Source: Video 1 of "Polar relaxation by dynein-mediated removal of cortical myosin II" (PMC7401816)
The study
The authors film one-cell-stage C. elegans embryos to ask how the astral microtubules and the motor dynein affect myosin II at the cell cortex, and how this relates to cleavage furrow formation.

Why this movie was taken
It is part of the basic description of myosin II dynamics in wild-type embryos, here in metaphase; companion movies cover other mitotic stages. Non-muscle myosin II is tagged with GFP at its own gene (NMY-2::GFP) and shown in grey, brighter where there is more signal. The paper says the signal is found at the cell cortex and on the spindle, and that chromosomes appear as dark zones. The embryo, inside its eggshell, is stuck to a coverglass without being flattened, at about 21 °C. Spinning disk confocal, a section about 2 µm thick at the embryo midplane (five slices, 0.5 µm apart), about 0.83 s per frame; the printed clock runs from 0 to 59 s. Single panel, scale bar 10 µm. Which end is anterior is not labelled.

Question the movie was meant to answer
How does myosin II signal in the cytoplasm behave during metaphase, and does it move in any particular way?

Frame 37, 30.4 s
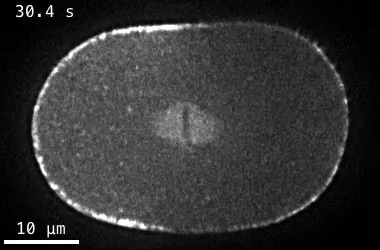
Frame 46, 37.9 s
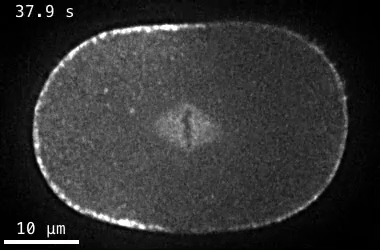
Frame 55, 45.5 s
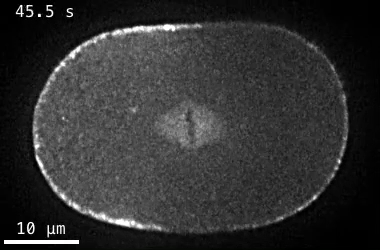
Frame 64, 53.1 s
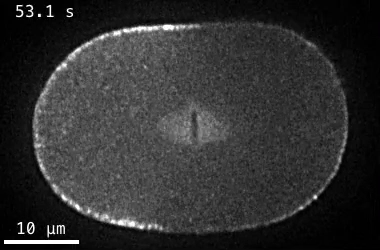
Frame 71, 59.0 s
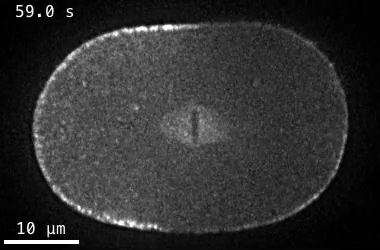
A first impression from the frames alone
Possible fast inward run of one myosin particle from the capped pole during metaphase. A compact bright punctum lies about 2.4 µm inside the polar cortex at 43.8 s. A similar punctum lies about 1.2 µm deeper, almost directly toward the spindle, at 45.5 s, and the first position is then empty. If they are the same particle, it moved at roughly 0.7 µm/s, far faster than the random motion of the other particles and within the range known for dynein. The notes recorded only the second position and called its origin unknown. Identity is an inference: the intermediate frame is not on the sheets, the distances are eye estimates, and the punctum is lost by 47.2 s. Rare polar runs before anaphase would mean the transport machinery is already working but seldom engaged.

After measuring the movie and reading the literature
Apparent inward myosin run: probably two separate specks
In one event in one embryo, a myosin speck that seemed to dart inward from the cell end before chromosome separation is more likely two specks, because a weaker speck was probably already at the inner spot and none was seen travelling between them.

What cannot be tested comes first. The decisive checks (single slices, faster frames, a microtubule marker, dynein depletion in metaphase) are unavailable, so this concerns one pair of specks in one embryo and says nothing direct about cause.

In the one-cell worm embryo dynein pulls myosin II particles from the polar cortex toward the spindle poles, but the source paper reports this only after anaphase onset; in metaphase particles jiggle and fade. The first reader suspected an exception.

The two specks are real: (54,117) in frame 53 and (63,118) in frame 55, z 8.3 and 9.9, 1.2 µm apart, or 0.71 µm/s if one particle. That they are one particle is not supported. A weaker spot-filter peak sits at the inner position in 5 of 5 frames 50-54, thus before the outer speck and together with it in frame 53, one of the refuting conditions the reader named. Ranked against other cytoplasm, such persistence has a chance of 0.008-0.038 over six filters, and 0.013-0.050 for the three frames before the outer speck. In frame 54 the joining path is empty (z 1.5), whereas injected sharp spots of amplitude 60-100 score at least 3.2-6.2.

Several measurements go the other way. Total flux at the inner site is within noise in all 5 of those frames. A particle smeared during frame 54 would score only 1.8-3.0 and could be missed. The two bright specks resemble each other and outshine the earlier inner peak; they are the only late pair that bright and that far apart (1 of 1). The outer speck's likely earlier self must have made a larger step than usual, about 4 px. I therefore put two particles at 0.82 and a true run at 0.08. Brightening by passing through focus is inference.

The wider survey is weaker than I would like. Linked tracks of five frames or more moved inward by 1.2 µm in 0 of 77 cases here and 0 of 130 in metaphase of Video 2, against 6 of 34 in anaphase Video 3 (none outward) and 11 of 223 in anaphase of Video 2 (none outward). But the same linker gave 8 of 164 inward and 3 outward in the dynein-depleted movie, where none is expected, and cannot see a three-frame run. A two-step search in late frames found 0 inward, 3 outward, 3 sideways, with a poor control.

Figures 1, 2, 3, 5, 7 and S3 show or score directed transport in anaphase. The authors told a referee that Video 1 particles lack pole-directed motility. Redemann and colleagues counted 0 invaginations in metaphase in 17 embryos. Nothing is left as new.

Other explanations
1) One particle carried by dynein at about 0.7 µm/s: about 0.08. For: speed equals the anaphase mean, spots look alike, direction right, and blur could hide frame 54. Against: B probably occupied before and during frame 53; no midway spot. If the frame-54 spot at (64,119) were the same particle it would have moved about 10 px in 0.83 s, about 1.6 µm/s, above the paper's 1.295 µm/s linking limit and at the top of its speeds. Dynein dependence is untested in this movie.
2) Isolated noise or codec flashes: about 0.07. For: abrupt z changes and within-noise flux at B earlier. Against: z 8-10.
3) Short membrane invagination: about 0.03. Against: no stalk seen; 0 invaginations in metaphase in 17 embryos. No membrane marker here.

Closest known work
PMC7401816 (source; passages opened): nearest. Same particles, random in metaphase, dynein-dependent and about 0.7 µm/s in anaphase. Differs only from the first reader's claim of a metaphase run.
PMC2924899 (Redemann 2010; passages opened): invaginations pulled poleward at 0.91±0.66 µm/s in nmy-2(RNAi), 0 in metaphase (n=17), many in anaphase; also seen during centration in perturbed embryos. Differs in marker and weakened cortex.
PMC5552355 (search listing only, not opened): dynein-driven organelle transport during centration.
Left as new: nothing established.

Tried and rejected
- Aperture photometry: too noisy to settle identity, and does not support B before frame 54.
- First persistence null included cortex; replaced by checks.
- Pair null: z>=5, frames 37-69, 4 inward, 2 outward, 2 sideways; frames 1-36, 20/16/22. No clear bias; small numbers. At lower mask stringency 40/31/66 at z>=6, which includes near-cortex spots.
- Two-step directed triplets, frames 37-71, z>5: 0 inward, 3 outward, 3 sideways; whole movie 17/12/39. It needs a visible middle point, so it cannot see a blurred step. Its V3 control (23/13/9) is contaminated near the furrow, and V2 counts are swamped by sideways links (1566 of 1576 in metaphase), so only weak use is made of it.
- The 5-frame linker found no V3-like excess of fast runs either: only 1 track of 34 in V3 and 0 of 223 in V2 anaphase exceeded 0.3 µm/s; it also gave 8 inward versus 3 outward of 164 in dhc-1 (V4), where none is expected. It is a weak detector of dynein runs.
- V2 prometaphase: 2 of 206 inward >=1.2 µm, 1 outward.
- Not runnable: slice-by-slice check, faster imaging, microtubule marker, dynein depletion in metaphase.

